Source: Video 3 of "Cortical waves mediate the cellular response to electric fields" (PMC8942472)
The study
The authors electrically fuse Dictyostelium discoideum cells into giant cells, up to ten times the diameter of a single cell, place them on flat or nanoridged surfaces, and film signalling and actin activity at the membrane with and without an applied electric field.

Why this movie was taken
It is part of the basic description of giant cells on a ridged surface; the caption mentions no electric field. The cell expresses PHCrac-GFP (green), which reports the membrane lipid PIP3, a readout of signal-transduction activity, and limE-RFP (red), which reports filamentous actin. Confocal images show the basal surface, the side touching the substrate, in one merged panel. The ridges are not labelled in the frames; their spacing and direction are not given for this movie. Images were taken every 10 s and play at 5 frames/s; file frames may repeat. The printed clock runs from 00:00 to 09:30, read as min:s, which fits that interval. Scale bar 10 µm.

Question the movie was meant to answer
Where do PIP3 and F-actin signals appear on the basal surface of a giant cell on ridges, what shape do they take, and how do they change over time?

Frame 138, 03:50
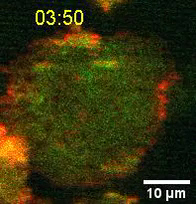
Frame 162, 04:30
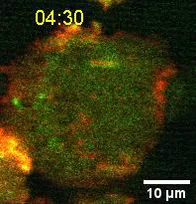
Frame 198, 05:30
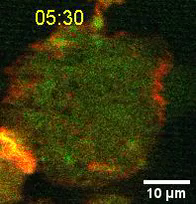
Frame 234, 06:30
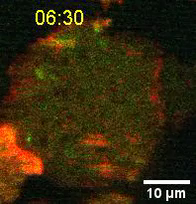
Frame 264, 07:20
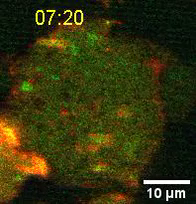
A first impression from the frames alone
A slow active zone may climb across the row direction, with each aligned streak being one slice of it. The notes treat the lower streak (03:50-04:30), the streak about 6 µm inward of it (06:00-06:30) and the mid-base streak (07:50-08:30) as separate firings. By eye they start in spatial order toward the upper margin. They are about 6-7 µm apart and start roughly 90-110 s apart, so the implied cross-row speed is near 4 µm/min, close to the along-row speed of the uppermost tip (seen; rough). The first half looks similar: lower rows die first, then middle rows, then upper rows, ending in the arch protrusion. Inference: a two-dimensional signalling wave, or its refractory boundary, crosses the ridges slowly while ridges comb actin into lines. That would reconcile aligned streaks with sideways spread. Only three starts support the second climb, so chance order is a real alternative.

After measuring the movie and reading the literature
Streaks switch on row by row, once
In one giant amoeba on a ridged surface, streaks of signal and actin switched on roughly in order from the bottom edge towards the middle over about five minutes, but the older streaks stayed lit and none of four other ridged movies showed a convincing repeat, so this is a single growing active zone or chance, not a demonstrated wave.

Giant Dictyostelium cells on ridges show aligned streaks of PIP3 and F-actin. The first reader proposed that the streaks are slices of a slow wave climbing across the rows. This rests on one climb in one cell, with no second field-free ridged movie to test it, and two tests of a wave came out against it.

What is seen: the 347 frames hold 58 images. In the second half, rows switch on from the lower margin at about 230 s to mid-base at about 490 s, at about 3.0 µm/min in red and 2.5 in green. Surrogates with the same spatial and temporal correlation rarely do this (p 0.005-0.011), but the window was chosen after the event. A quiet region stays flat in red. Some green onsets coincide with a display step, so red carries the weight.

What goes against it: the rows do not go dark behind the front. Five of six keep 65-95% of their rise at the end, so the zone grows and does not pass. In the first half, middle rows end first, lower rows next and y64 last, not the claimed order. The slope is strong in x80-120, weak in x60-100, absent in x50-80, and collapses in x100-140 when the start is moved to 220 s. It falls to -0.69 without the lower margin. Several rows are out of order.

I then asked whether sideways order is general, testing whether one neighbour fired earlier and the opposite one later. At 2 µm the flat movie passes in both axes (0.70, 0.79; shuffled 0.43-0.49). On ridges it is clear along rows (0.68-0.74 in movies 6, 8, 9) but near chance across (0.51-0.54). Movie 7 is intermediate (0.62); the main movie is inconclusive (0.59, n 60). So 0 of 4 give a convincing repeat. These movies carry a field, and the test covers only 2-4 µm steps. Equally ordered windows occur in 18 of 392 samples of movie 9 and 2 of 110 of movie 6.

The source paper shows this cell as quasi-1D patches, with kymographs along ridges only. It already reports waves spanning several ridges, mainly in a field. What is left as new is the serial onset of separate streaks without a field.

My reading, inferred, is a single expansion of a persistent active zone from the lower margin, with chance order a close rival. The cause, whether row-to-row recruitment, shared excitability or contact, is untested. Cross-row onset maps in several field-free cells would decide.

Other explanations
1. Chance order of independent patches (about 35%). For: 18 of 392 overlapping windows in movie 9 (4.6%) and 2 of 110 in movie 6 reach |rho| >= 0.85; event picked by eye; the main movie's local test is inconclusive (0.59, n 60; 0.63, n 27; shuffles 0.39-0.62). Against: surrogate p 0.005-0.011.
2. Cell spreading or contact at the lower margin (about 12%). For: rows y152-172 begin dim and brighten before the streaks, and removing the margin lowers rho to -0.69. Against: order is not abolished; y92-148 is inside the base.
3. Two-dimensional wave with a recovering back or refractory boundary (about 5%). For: forward slope. Against: trailing rows stay lit; first half fails.
4. Focus, bleaching, drift or display artefact (about 3%). Against: flat quiet region and outside level in red. The green step affects green only.

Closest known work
Nearest, opened: PMC8942472 (source). Same cells and surface type; already reports waves spanning several ridges, chiefly under a field, and their size across ridges. Left as new: only the serial, minutes-long onset of separate streaks without a field, seen once.
PMC9092214 (opened, passages): HL60 cells; local actin waves follow ridges while larger-scale motion follows a perpendicular field. Differs in cell type and imposed cue.
PMC8479871 (opened, passages): PIP3 waves guided and pinned at the contact perimeter of Dictyostelium with actin inhibited; bears on a start at the margin; no ridges.
PMC11079865 (abstract opening only): membrane topology and curvature shape PIP3 waves.
Six searches (29, 30, 32-35) returned no report of this; two relevant-looking searches did not surface the expected microtopography or giant-cell wave papers, so coverage is incomplete.

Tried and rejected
Moving back or refractory boundary: rejected on retention and first-half order. Repeated frames and brightness drift: do not make the red slope. Row pitch by Fourier: strongest spacings 3.4-7.7 µm, so streaks could not be assigned to single ridges. Space-time components merged into one blob: uninformative. Movie 7's diagonal band is a bright patch at the cell edge moving round as the cell changes shape. Window base rate gave 1 usable window in movie 7 and none in movie 8: untested there; the flat movie gave 4 of 14. Base-rate windows allow cell motion and brief or long onsets, so they are not an exact match to the event.

